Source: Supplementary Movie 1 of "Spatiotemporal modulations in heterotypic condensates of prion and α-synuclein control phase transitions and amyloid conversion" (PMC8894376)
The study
The authors mix two purified recombinant human proteins, prion protein (PrP, residues 23–231) and α-synuclein, in a test tube and examine how the mixture behaves, using turbidity, microscopy, photobleaching recovery and fluorescence anisotropy. There are no cells in this preparation.

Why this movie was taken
It is part of the basic description of droplets made from PrP (30 µM) and α-synuclein (40 µM), without RNA. It is a single-panel confocal fluorescence view in a chambered coverglass at room temperature, ×63 oil objective. Only red is shown; elsewhere in the paper red is Alexa-594-labelled PrP, doped at about 1% into unlabelled protein, so red probably reports PrP, but the movie's caption does not say so. Black is the surrounding solution. There are 45 frames; the printed clock runs from 00:01 to 00:45, probably minutes:seconds, though the unit is not stated. Scale bar 10 µm.

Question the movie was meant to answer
How do the shapes, sizes and positions of the droplets behave over time, and what does that suggest about their material state?

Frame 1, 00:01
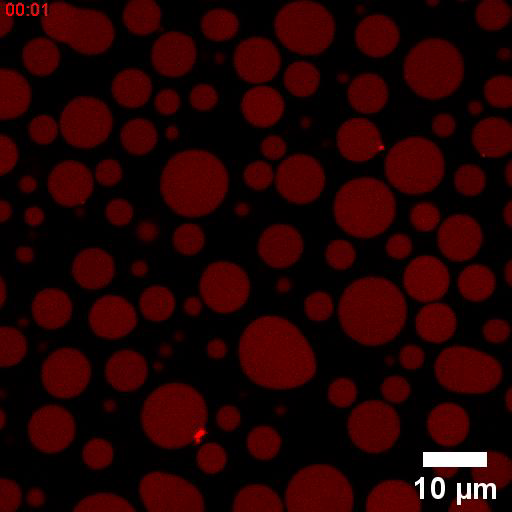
Purified PrP and α-synuclein have separated from solution into dense, protein-rich droplets surrounded by a dilute phase, with no cells or RNA involved. PrP has a flexible, positively charged N-terminal region and α-synuclein an acidic C-terminal tail, so many weak, largely electrostatic contacts probably hold the mixture together. In a liquid condensate such contacts constantly break and re-form, letting molecules rearrange while surface tension rounds the droplet and drives touching droplets to merge. A gel or solid would keep irregular shapes or stall partway through fusion. The movie tests which behaviour applies here.

At 00:01 the mixture is already well demixed. Most droplets have circular outlines, up to about 10 µm across, and the labelled protein, probably PrP, fills them evenly against dark solution, as expected if surface tension shapes them. A two-lobed body with a shallow waist, and several egg-shaped or elongated droplets, look like pairs caught at different stages of merging. One frame cannot show whether they are relaxing or arrested, and contact with the glass could also distort them. A few bright specks at droplet edges are probably small protein aggregates, though clumped dye is possible. α-Synuclein is not visible separately, so its place in the droplets is inferred from the study.

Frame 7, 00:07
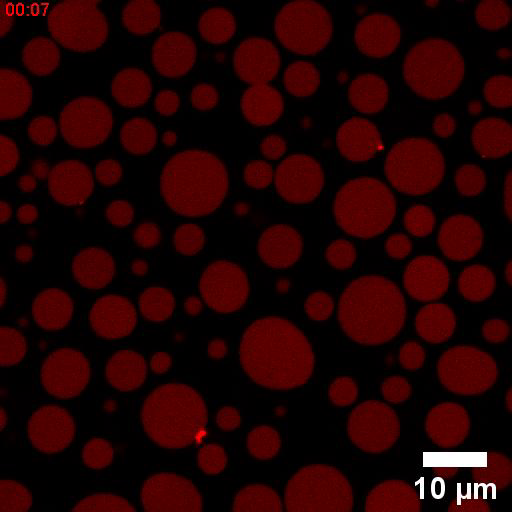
The droplets are behaving as liquids: surface tension is pulling merged pairs toward a circular outline, which needs the proteins inside to flow past one another as their weak contacts break and re-form. The two-lobed body has lost its waist and become a broad oval. The elongated droplet and the egg-shaped one have also shortened and evened out. This settles the earlier doubt: these shapes were relaxing, not arrested, within about six clock units (seconds, if the clock reads as expected).

New fusions have begun. A cluster of tiny droplets has gathered into one round droplet, and two large neighbours that were separated by a thin gap are now joined by a narrow neck. A few faint, blurred droplets have sharpened or newly appeared, probably sinking into the focal plane rather than condensing there.

The bright specks stay irregular and do not spread into the adjoining droplets, consistent with solid aggregates.

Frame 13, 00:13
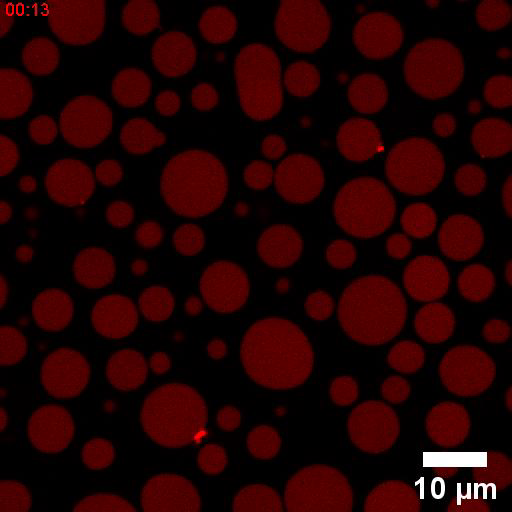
Fusion is continuing, and its pace depends on size, as expected for viscous liquid droplets. Surface tension drives protein to flow into the curved neck between partners, and larger bodies must move material farther. The two large joined droplets have widened their neck from about 2 to 6.5 µm, giving a capsule with only a faint waist, but remain clearly elongated. The droplet carrying a small edge speck took in a faint, small neighbour soon after 00:07, passed through a pear shape and was nearly round within about five clock units. Another tiny droplet drifted into contact with its larger neighbour and has just begun to merge, making a teardrop. The older ovals are only slightly rounder, since the driving force weakens as shapes approach a circle.

Two other droplets each absorbed a tiny, dim neighbour at about 00:10, showing a bump that smoothed away within a few clock units; the dim partners were probably mostly outside the focal plane. One more droplet widened with no partner in view, perhaps by fusing above or below that plane. The small speck stayed at its host's edge throughout that droplet's fusion, so it did not dissolve into the flowing protein.

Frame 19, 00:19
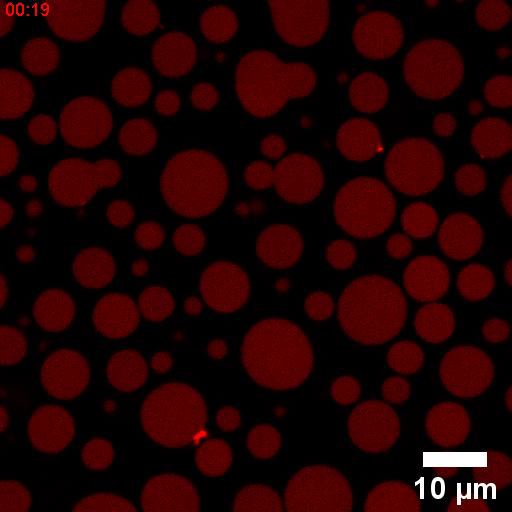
The droplets are still liquid, and one fusion is now setting up the next. As surface tension shortened the capsule formed by the two large droplets, it bulged sideways into a round neighbour that had sat just beyond a thin gap. The boundary between them gave way around 00:17 to 00:18, and by 00:19 a broad neck joins all three volumes.

A droplet with a faint edge speck also merged with its smaller neighbour at about 00:18, while the earlier teardrop was round by about 00:16. Another small-and-large pair stayed side by side with a dim seam throughout most of this interval and only now seems to be opening a bridge. The slow step is probably draining the thin film of dilute solution between surfaces; once it ruptures, the neck widens within one or two clock units.

The droplet beside the large speck widened around 00:16, probably by taking in an out-of-focus partner. The bright specks remain undissolved.

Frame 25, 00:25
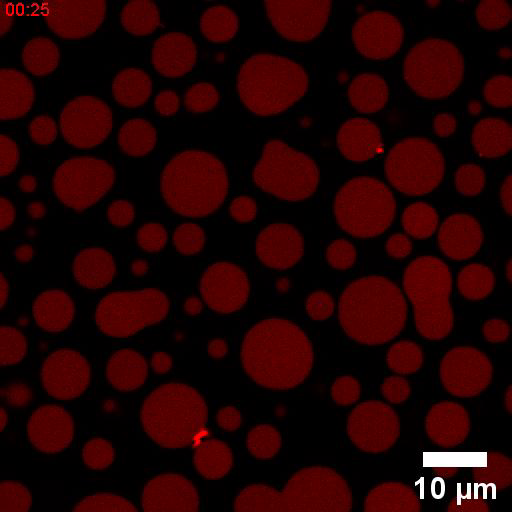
The mixture is coarsening by coalescence, with several film ruptures close together. The bridge noted at 00:19 opened by 00:20, and the small droplet flowed into its large neighbour, losing its waist by about 00:23. The merged body then met a third droplet beside it, which by 00:25 is only a broad bump, another fusion setting up the next. Two further pairs connected around 00:22 to 00:23 and are already short-waisted capsules, and another large pair has just joined. The earlier three-part body has relaxed to a rounded egg.

Isolated droplets barely change size, and tiny ones persist beside large ones. Over these few clock units, then, growth comes from contact; transfer of protein through the dilute phase (Ostwald ripening) is too slow to see.

Two faint neighbours became one sharper droplet around 00:22, probably merging as they settled into focus. The large speck remains compact and undissolved, with fluid droplets on either side.

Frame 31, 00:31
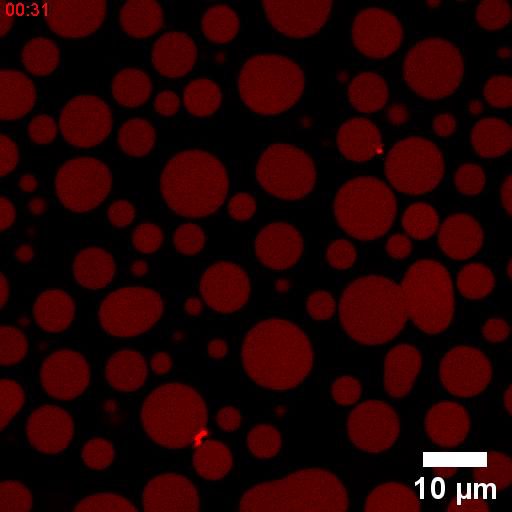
The droplets are still flowing as liquids, and the chain seen at 00:19 has repeated: one fusion moves a boundary until it triggers the next. As surface tension shortened one capsule into an oval, its side swelled toward the largest neighbour; they touched at about 00:30, and by 00:31 a distinct neck joins them. Two small droplets connected near 00:28 and are already a short, faintly waisted body.

Older fusions keep relaxing: the other capsule is now a smooth oval, the droplet with the broad bump is nearly round, and the latest large pair has almost lost its waist. If the clock is in seconds, this pace suggests a viscosity-to-surface-tension ratio of very roughly one second per micrometre, though drag from the glass could inflate it.

The blurred droplet at the margin sharpened by 00:28, apparently while joining its neighbour. The large speck remains undissolved, and its two flanking droplets remain separate, so being bridged by aggregate has not made them fuse.

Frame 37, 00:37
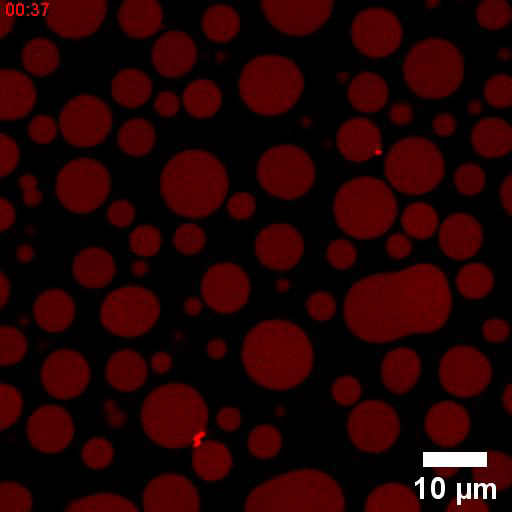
The droplets still flow as liquids, and the largest fusion shows a fast stage followed by a slow one. The strongly curved neck between the large partners drew protein in quickly, widening from roughly 5 to more than 8 µm by about 00:34. Filling then slowed as the curvature, and with it the driving pressure, fell, and the waist reached just under 10 µm by 00:37, when the pair is a capsule about 17 µm long. Its ends have drawn in, opening the gaps to its small neighbours, so this time relaxation has set off no further fusion.

Joining has not evened out the label. The brighter partner's end is still about 13% brighter than the other, as at 00:31, with a ramp replacing the sharp seam. Labelled protein, probably PrP, may be mixing more slowly than the body changes shape, although unequal droplet heights or focus could also give this contrast. In the smaller oval joined around 00:22–00:23, the two ends are becoming alike.

The smaller two-lobed body lost its waist by about 00:34 and is now egg-shaped, again showing that smaller bodies relax sooner. Two tiny droplets have drifted together and joined into a dumbbell by 00:37, and a blurred, out-of-focus pair may be doing the same.

No fusion has visibly stalled, so there is no sign of gelation yet. The large speck remains solid-looking, and its flanking droplets have not merged.

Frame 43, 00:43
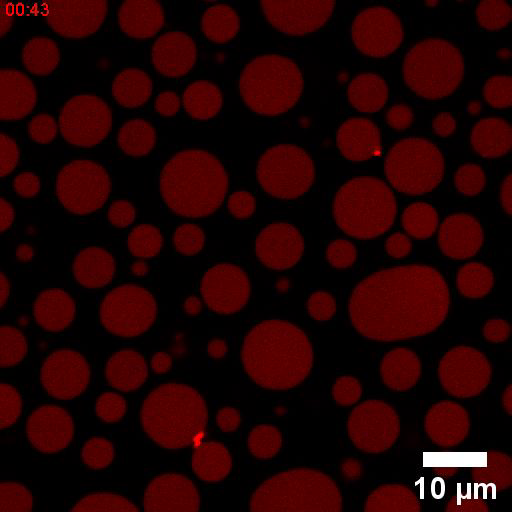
The droplets are mainly relaxing now: I see no new bridge between sharply focused neighbours, while surface tension keeps rounding the bodies already joined. The largest pair lost its shallow waist by about 00:42 and is now a smooth oval, having shortened from about 17 to 16 µm. The tiny dumbbell became round by about 00:40, and the egg-shaped droplet is nearly circular. To go from a length-to-width ratio of 1.8 to 1.4, the dumbbell took about one clock unit, the egg-shaped body three to four, and the largest body, roughly twice the egg's width, about eleven. In other coacervates, freely suspended pairs fuse in a time proportional to radius [PMC8514506]. The rise here looks steeper, so drag or flattening on the glass probably slows the largest body further; its slowness need not mean stiffening.

The blurred pair did merge, passing through a lopsided blob at 00:40 to one crisp, nearly round droplet by about 00:42. It probably settled into focus as it fused, so its apparent growth is partly a change of optical section. Other faint droplets appeared, so sedimentation probably still supplies partners.

The large speck persists and its flanking droplets remain unfused. The mixture stays liquid over this short recording, which cannot exclude later hardening.

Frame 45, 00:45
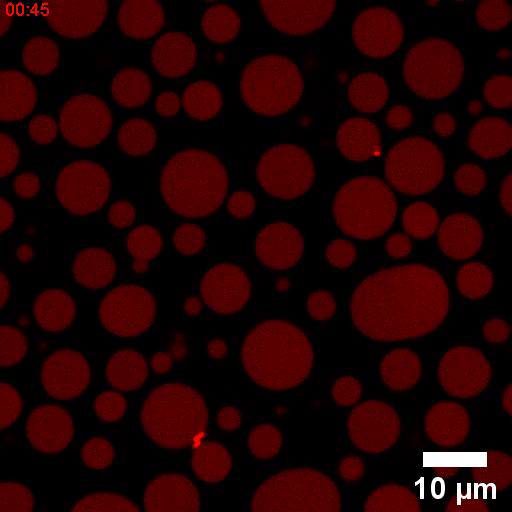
The mixture still flows and coalesces as a liquid in this last frame. A tiny, slightly blurred droplet was still separate from its larger neighbour at 00:44. By 00:45 a short neck joins them, so the film of dilute solution between them has probably just ruptured. A droplet at the field's edge abruptly widened into an egg shape at 00:45, probably by fusing with a partner outside the view. Meanwhile the largest oval keeps shortening, from about 15.9 to 15.6 µm, without stalling, yet the end that came from its brighter partner is still brighter. The older, smaller oval joined at 00:22–00:23 has evened out by now, so slow mixing of the label is plausible, though not proven.

Another faint droplet sharpened, consistent with settling into focus. The large speck persists and its flanking droplets are still unfused.

Over the whole recording, the round outlines, repeated fusion and size-dependent relaxation all indicate viscous liquid droplets that coarsen by contact, with a few solid-looking specks. Fusion reports flow of the bulk droplet; photobleaching recovery would be needed to measure how freely PrP moves inside, and α-synuclein's mobility would need its own label.

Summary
PrP and α-synuclein have separated from solution into dense droplets, probably held by many weak, largely electrostatic contacts. These contacts break and re-form, so the protein can flow and surface tension can reshape it. At 00:01 most droplets were already round, and a two-lobed body lost its waist by 00:07.

Two large neighbours joined by 00:07, formed a capsule by 00:13, bulged into a third droplet at 00:17–00:18, and were egg-shaped by 00:25 and nearly round by 00:37. Another pair joined around 00:22–00:23. Its merged body touched the largest neighbour at about 00:30, became a capsule by 00:37 and a smooth oval by 00:42, and was still shortening at 00:45. Small pairs rounded within a few clock units.

Droplets that sharpened into view probably settled from above and supplied partners. The population became coarser by contact, while isolated droplets barely changed. Two bright specks stayed solid-looking throughout.

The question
Shapes relax toward circles, merged bodies grow at their partners' expense, and most isolated droplets keep their size and place (median diameter unchanged, median shift about 0.2 µm). Repeated fusion, with larger bodies relaxing more slowly, indicates viscous liquid droplets. The clearest evidence is the triple fusion (00:13, 00:19, 00:25, 00:37) and the largest pair (00:31, 00:37, 00:45); no fusion visibly stalled.

The movie clearly answers the qualitative question: the bulk is liquid over this recording. It answers only partly beyond that. Relaxation slows more steeply than in proportion to size, unlike freely suspended droplets of other coacervates [PMC8514506], so glass drag or flattening probably contributes. The clock unit is unstated, and one optical plane misses vertical contacts. It cannot measure viscosity reliably, exclude elasticity at short times or later hardening, or show α-synuclein's mobility.

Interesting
1. Joined droplets can keep two brightness levels. The largest pair's ends still differ by about 13% from 00:31 to 00:45, although its outline rounds; a smaller oval evens out between 00:23 and 00:44. Labelled protein may mix more slowly than shape relaxes, but droplet height or focus could mimic this. The contrast is measured; its cause is a guess. Z-stacks and fusing differently labelled droplets would test it.

2. Two bright specks stay at droplet edges, and the larger comes to span the gap between two droplets that never fuse, after one of them widened at 00:16. They could be aggregates trapped at the interface, perhaps holding surfaces apart. Persistence is certain; composition and effect are not. Two fainter edge specks are no longer clear by 00:37, through dissolution, bleaching or focus. Speck photobleaching and an amyloid dye would help.

3. Some large neighbours stay separated by a thin gap throughout, while others join within a few clock units. Slow film drainage, surface charge or attachment to glass could explain this. Varying salt and glass coating, or pushing droplets together with optical tweezers, would separate these.

4. Fusion seems to propagate: a relaxing body's moving boundary meets another neighbour (00:17–00:18, 00:30). I am fairly sure of these sequences, less sure that they dominate coarsening. Comparing many fields with random-contact simulations would test this.

